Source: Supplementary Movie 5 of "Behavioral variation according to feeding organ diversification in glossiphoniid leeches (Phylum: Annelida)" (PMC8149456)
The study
The authors offer several leech species different live prey, film how they feed, and compare the muscle structure of their feeding organs in adults and juveniles. Known leech feeding modes include swallowing prey whole and piercing the prey with a proboscis to take up body fluids.

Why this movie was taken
It belongs to the juvenile feeding tests. It shows a young Alboglossiphonia sp. (called juvenile or larva; untreated, no fluorescent marker, natural color) with live prey. The small, pale, translucent animal is the leech; the long reddish worm is the prey. The prey in this clip is not named; it is probably the freshwater oligochaete Limnodrilus hoffmeisteri, one of the prey species used in the study. A smaller inset at lower right shows a leech and worm with a red arrowhead, whose meaning is not stated. No clock or scale bar is visible in the first and last frames; playback speed is not stated, and many frames are repeats.

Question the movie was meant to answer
How does a juvenile Alboglossiphonia sp. behave toward its prey, and by what mode does it feed?

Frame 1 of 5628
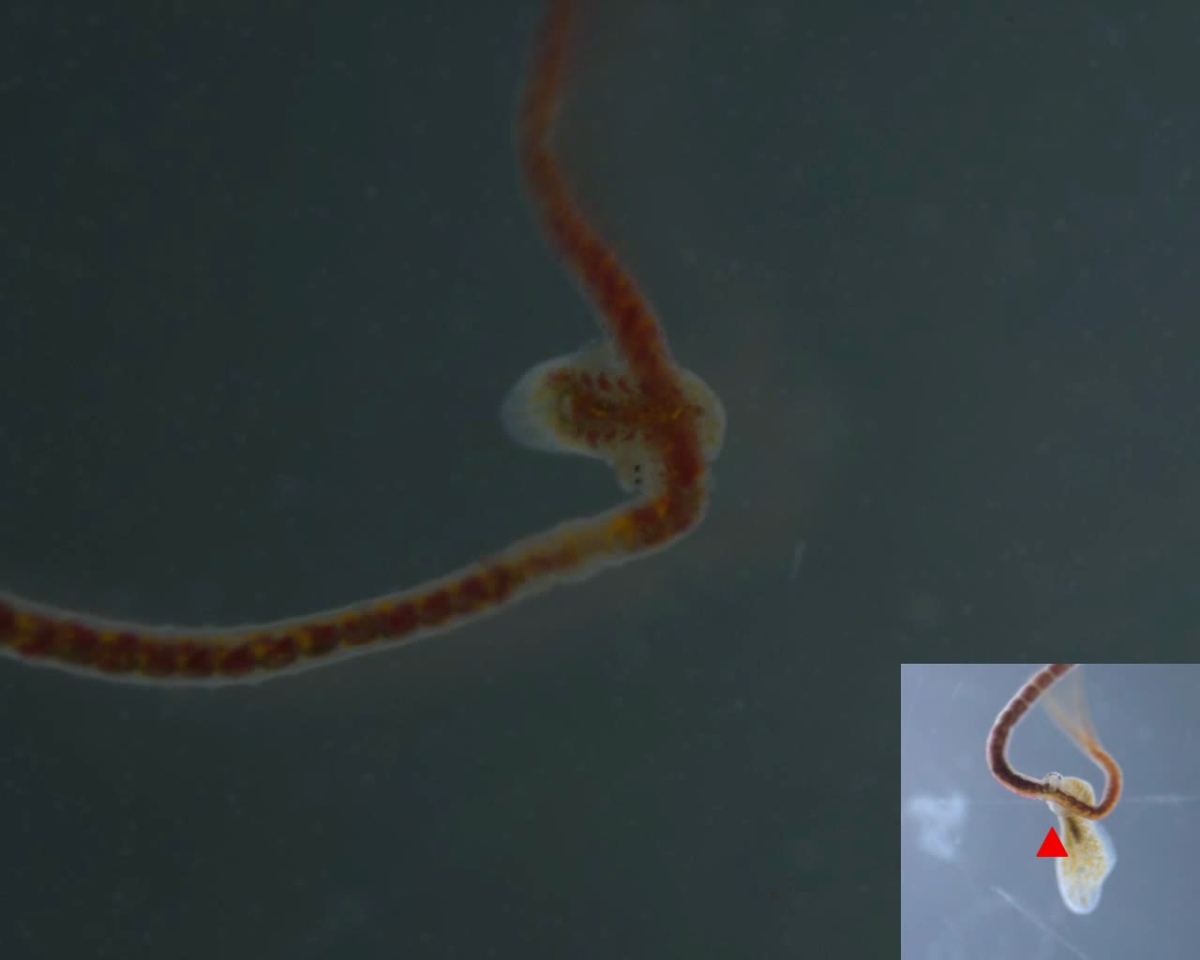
A juvenile glossiphoniid leech already holds a live worm many times its own length, so the clip opens during an encounter rather than before it. Glossiphoniids have no jaws. They grip with suckers and a muscular body wall and feed through a muscular proboscis that can be pushed out of the mouth: it draws up blood or body fluid, but some species also use it to take smaller prey mostly whole [PMC8717304]. The movie asks which mode this juvenile uses.

The prey, probably Limnodrilus, is a segmented oligochaete whose natural pigment likely comes from haemoglobin dissolved in its blood, while yellowish tissue along its gut is probably chloragogen. The worm crosses the leech's body and bends sharply beside a small pale lobe bearing two close dark spots. These are probably eyespots, since the relative A. lata has three pairs with the front pair close together [PMC5745604], so the lobe is the best candidate for the head. That posture suggests the leech is bracing or curling against the worm, though the suckers cannot be resolved.

Through the leech's translucent wall, pigmented branches line up in pairs along a midline, as crop pouches would; they may already hold worm blood, from this or an earlier meal. A paler stretch of worm near the grip could mean local fluid loss, or simply stretching. No proboscis is visible, so piercing remains unproven, but the worm's intact width argues against swallowing so far.

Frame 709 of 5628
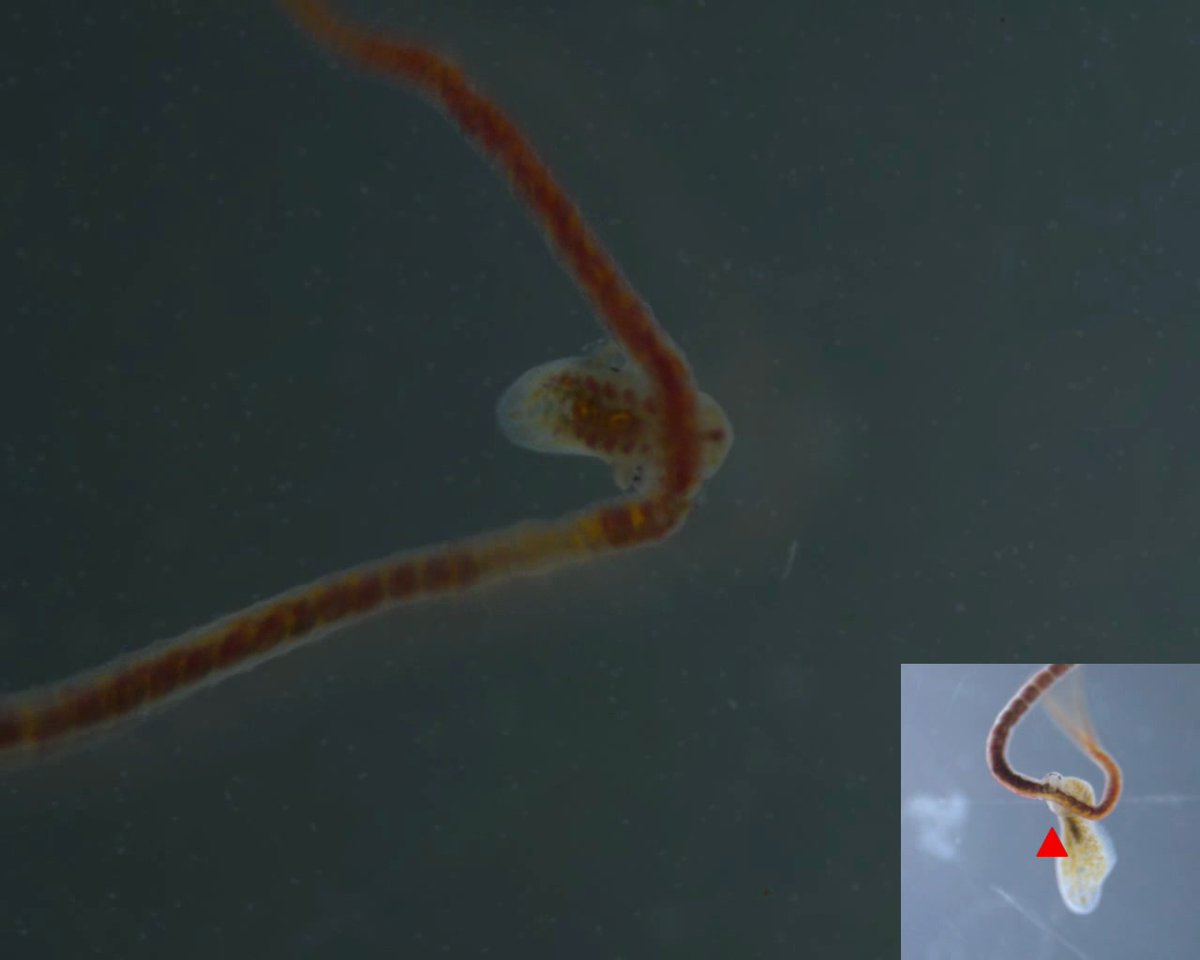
The leech keeps its hold while the worm struggles, and a pigmented column appears in its own midline. Both free lengths of prey swing, slowly at first and then more vigorously: late in the interval one end whips round into a sharp hook, then largely straightens. Waves of one-sided longitudinal muscle contraction probably drive this, so the worm's body-wall muscle and nerve cord still work on both sides of the grip. As the hook forms, the leech's bent front part is dragged toward the worm by about a fifth of the leech's visible length, then partly recovers, while its broad end stays put. An anchored, elastic body would give way like this without letting go.

In that same bent part, where the midline carried only a faint dark streak, a thin reddish rod becomes visible past the worm and moves with the leech. It lies in line with the crop, so it is probably the front of the gut holding worm blood. Fresh uptake could fill it, but so could crop contents squeezed forward, or the midline being exposed as the body turns.

The pale stretch of worm persists a few segments from the grip. It narrows abruptly during the hardest bending, then regains most of its width yet stays pale, so stretching alone no longer explains it well. Neither piercing nor swallowing is visible.

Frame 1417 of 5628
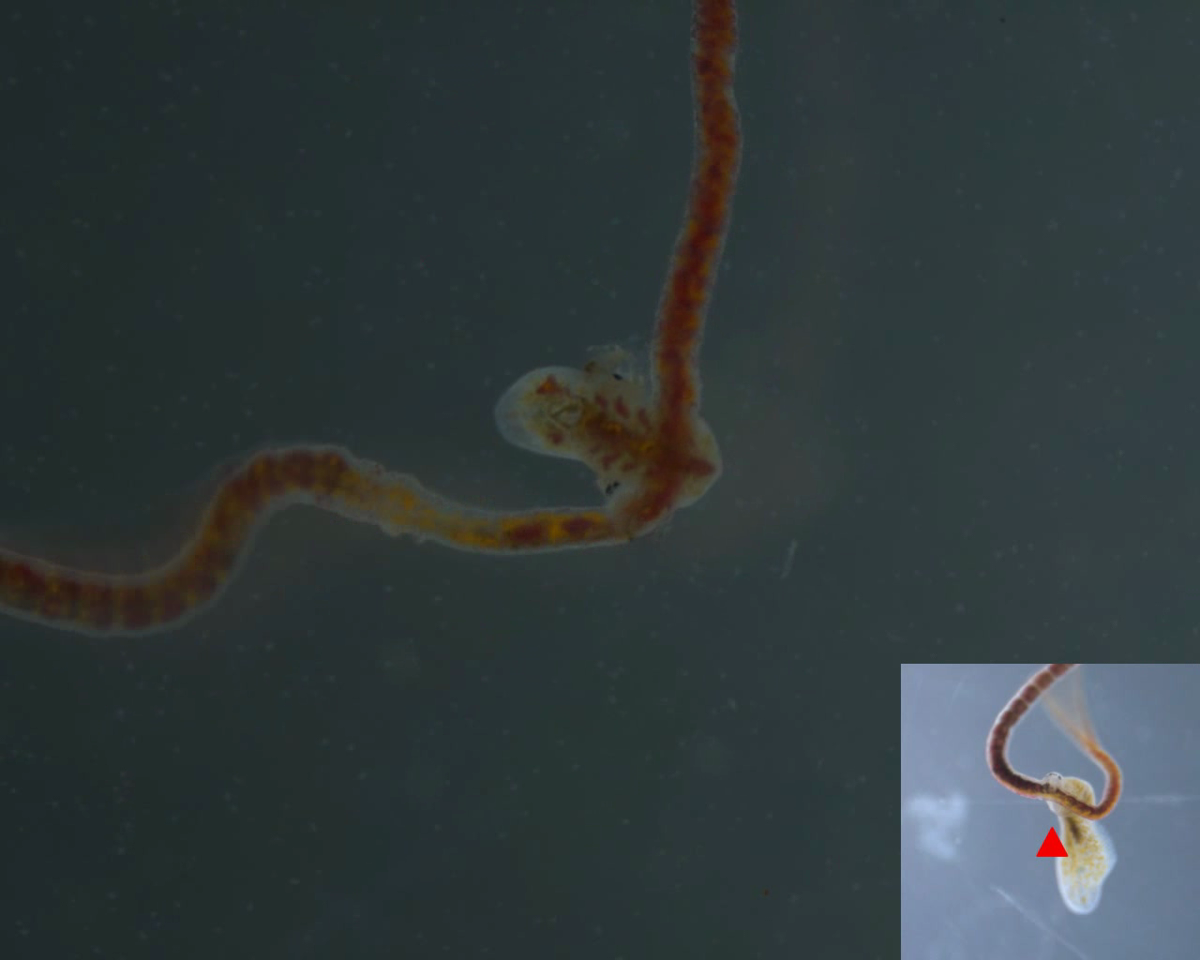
The leech still restrains a vigorously moving worm while pigmented contents shift forward inside its gut. The midline column in its bent front part thickens and darkens until, where it passes under the worm, it is one of the most obvious structures in the leech. The crop pouches crowd together toward the broad end at first, then spread out again as separate pairs along the midline, and the pigmented area in that end falls to less than half. The pouches were already distinct at the start of the movie, so their reappearance means the crop has lengthened and passed contents forward, not that it has just filled. The column had grown markedly before the rear of the crop emptied, so some uptake from the worm may have contributed, but no inflow is seen.

The worm alternately straightens and bends while the grip holds, and its blunt end curls into view a short distance beyond the leech, so it is held nearer one end. Its outline becomes corrugated late on, probably as longitudinal muscle shortens the segments. The pale stretch persists through both states, supporting displaced or lost contents there, while the dark part next to the leech looks longer and thinner, as if pulled.

A second small knob with a dark mark and a beaded rim projects from the leech's opposite side, so the head cannot be placed with confidence. No proboscis or swallowing is visible.

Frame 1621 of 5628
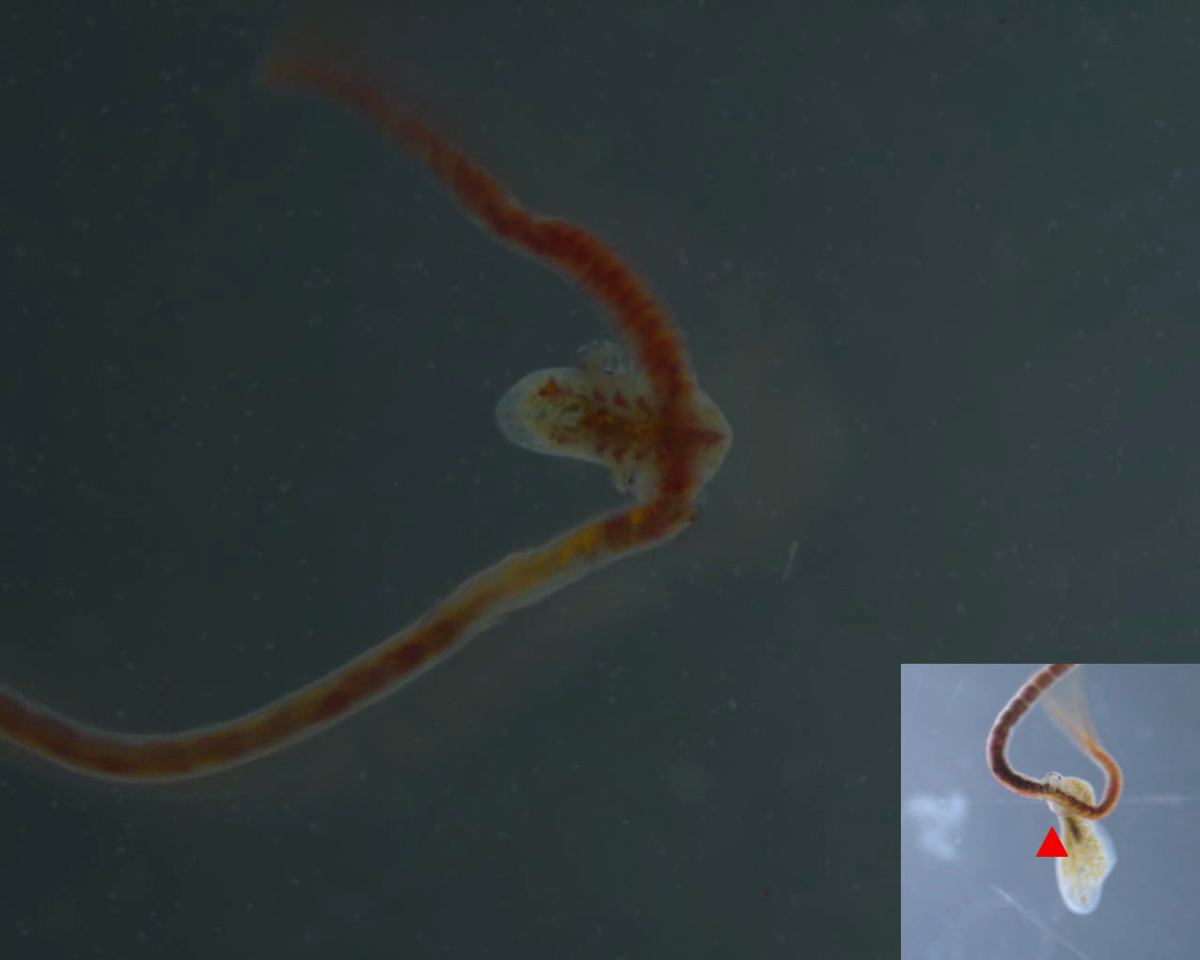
The juvenile leech keeps its hold through a full cycle of the worm's shortening and stretching. The prey first straightens its S-shaped length, then bunches its segments into close, thick rings, and at the end becomes thin and smooth. Longitudinal muscle probably shortens it, then circular muscle squeezes the fluid-filled coelom to lengthen it again. The other length swings across toward the leech's free side, its far part lifting out of focus, so muscle on both sides of the grip still works and the prey is not paralysed.

The pale stretch persists through both states but now lies nearer the leech, because the dark portion between them has become shorter. Those segments may have contracted, slipped toward the grip or lost some contents; these frames cannot separate the three. The leech's paired crop branches stay distinct without clearly enlarging, and the pigmented midline column in its bent front part stays just as strong. A column that lasts through changes in the worm's position is unlikely to be a passing focus effect, but its persistence does not show new filling. No proboscis is visible, and the prey is not being swallowed.

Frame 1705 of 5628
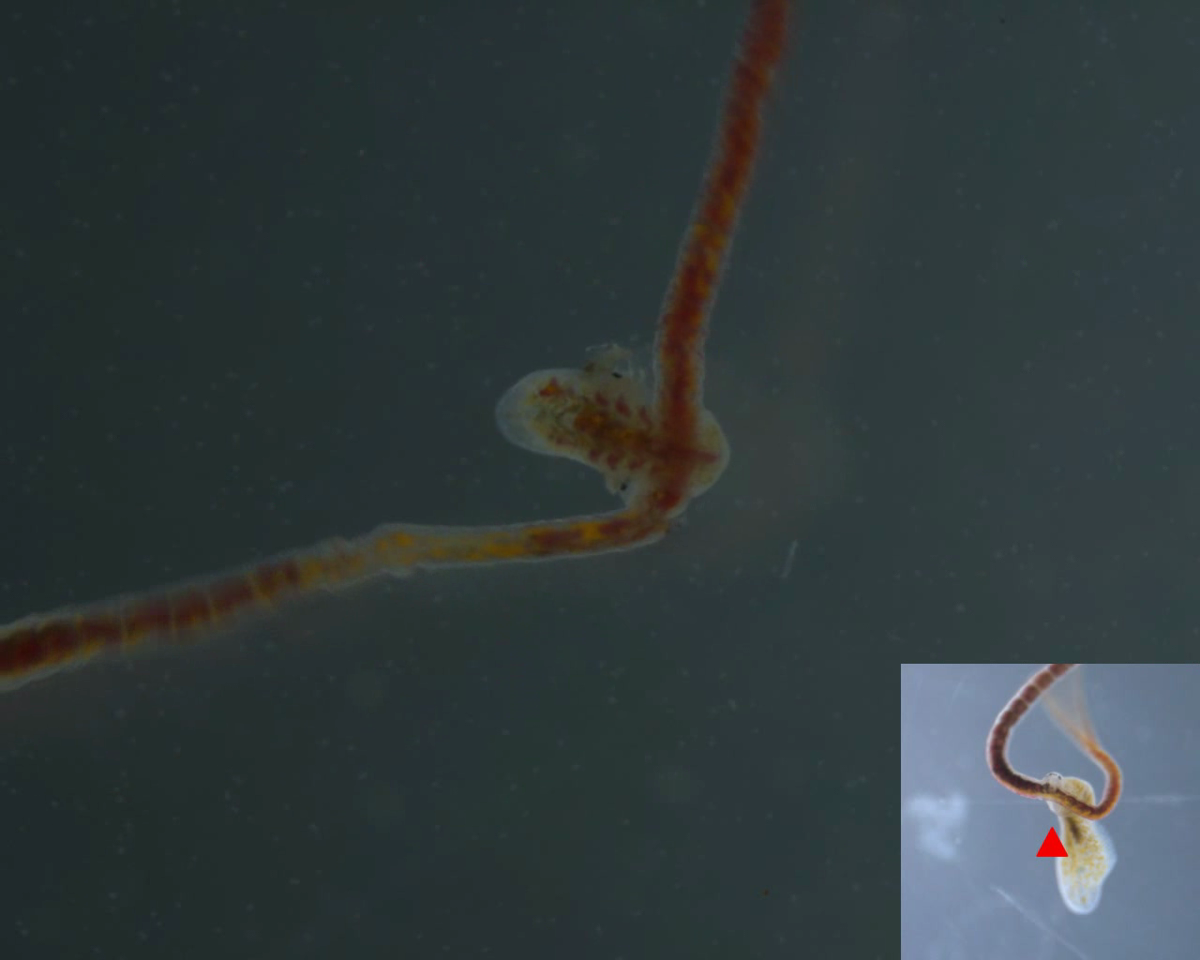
The worm keeps pulling against the leech's hold, and its pale stretch now looks slack as well as drained of colour. Beyond that stretch the segments fatten and their dark contents separate into blocks divided by pale lines, probably the septa between segments, as longitudinal muscle shortens them. The pale segments do not fatten with them: they stay narrow and draw out over a longer distance, with a wrinkled, kinked wall around a thin yellowish core. In oligochaetes septa limit fluid flow between segments, so local loss of coelomic fluid or blood could deflate this region while its neighbours stay firm. Passive stretching between contracting segments and the grip could also contribute.

The other length bends more tightly, then flips quickly to extend away from the leech, so paralysis is still absent. The dark part beside the grip has lengthened again, which makes the earlier shortening more likely reversible contraction than lost contents. The leech stays put and its crop branches do not clearly enlarge; neither a proboscis nor swallowing is visible.

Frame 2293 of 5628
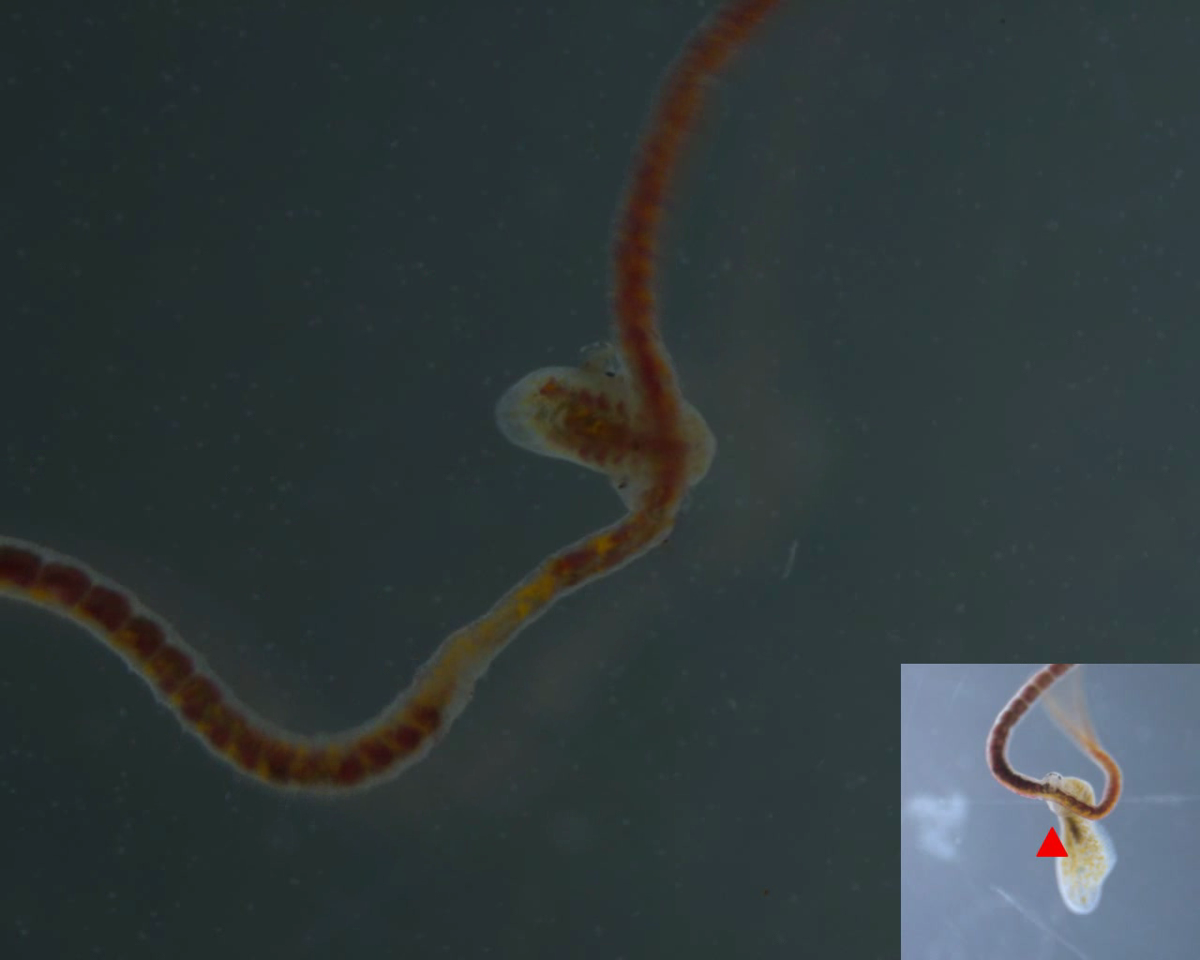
The leech absorbs the worm's pulling instead of losing its grip, and its gut contents move back as its body folds. When the worm thins and straightens partway through, the leech's gripping region is drawn toward the pale stretch while its broad free end stays put; the body then largely recovers its shape. An elastic body wall and an anchored end, perhaps held by the sucker, would explain this. Around that pull the pigmented midline column in the bent front part fades to about a third of its earlier contrast, while the crop near the broad end regains pigment. Opposite changes at the two ends fit contents pushed backward, although the crop pouches are also drawn closer together by the fold.

The worm goes on shortening and stretching, and its tapered, intact tip briefly comes into view on the other side of the grip before that length extends again. Both sides therefore still move actively, with no progressive paralysis.

The pale segments shorten and lengthen with these movements but never refill. When their neighbours contract into plump, dark beads, the boundary is abrupt, supporting local emptying with septa limiting refilling. The worm's blood vessels cross septa, however, so blood loss alone should not stay so local; displaced or lost gut and coelomic contents are also likely. No proboscis or swallowing is visible.

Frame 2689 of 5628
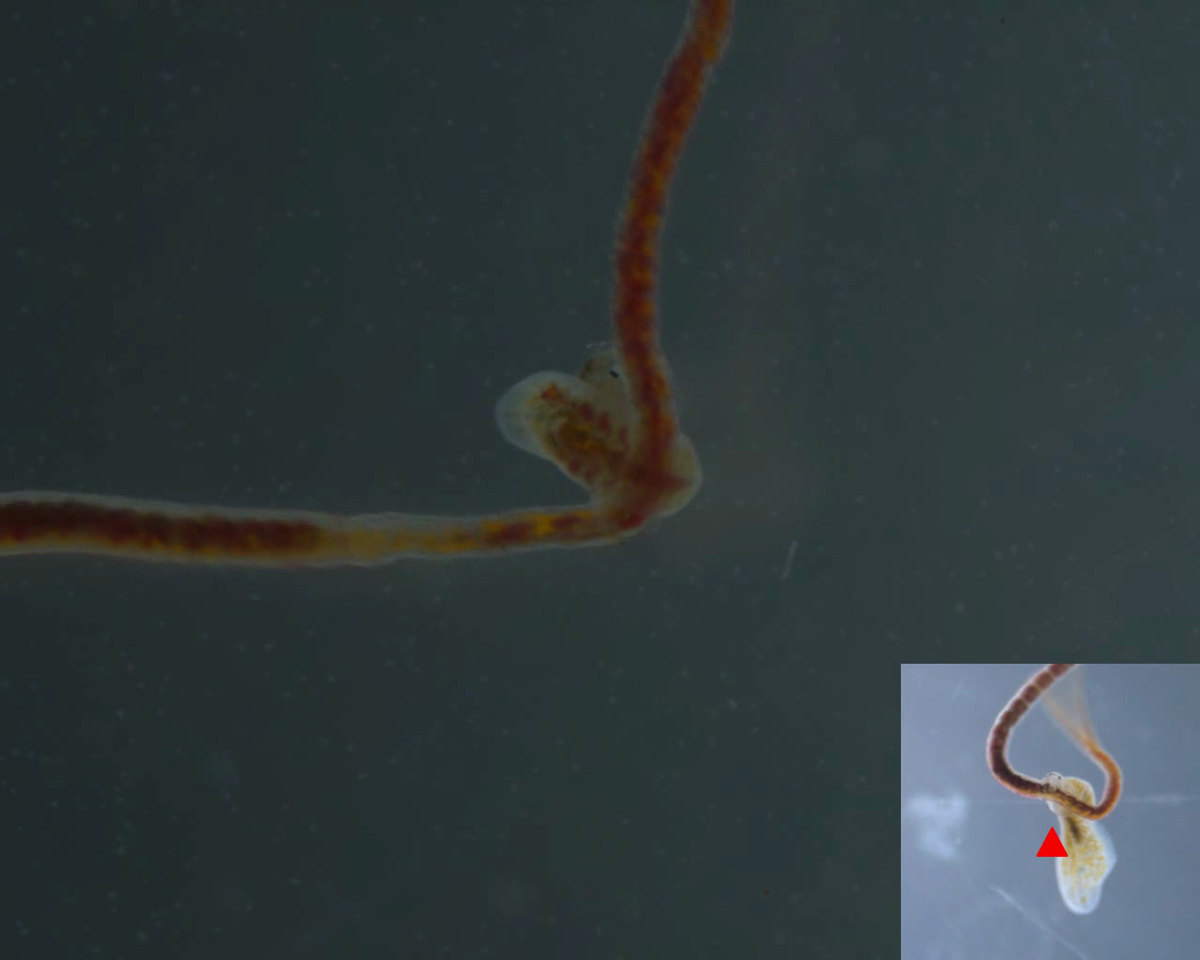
The leech's hold survives the worm's abrupt pull, with the leech's own body taking up part of the load. The worm first bunches its segments into plump beads and then bends. Late in the interval it jerks fast enough to blur and ends nearly straight. The leech's gripping region is drawn toward that length and its flank folds, while the broad free end stays in place, strengthening the case for an anchored end. The crop branches tilt and crowd together with this fold, so their altered look is better explained by bending than by filling. The same fold carries the small lobe with the paired dark spots out of sight behind the trunk, while the marked knob on the opposite side stays exposed: the trunk has pivoted over the part that holds the prey.

On the other side of the grip, the worm's intact end sweeps across the leech and back before extending again, so motor control persists on both sides.

In the straightened worm the dark beads merge into a continuous column, yet the pale stretch keeps its sharp boundary and does not refill. It wrinkles when short and thins when pulled, as slack, partly emptied segments would. What emptied it remains unseen: no proboscis or swallowing is visible.

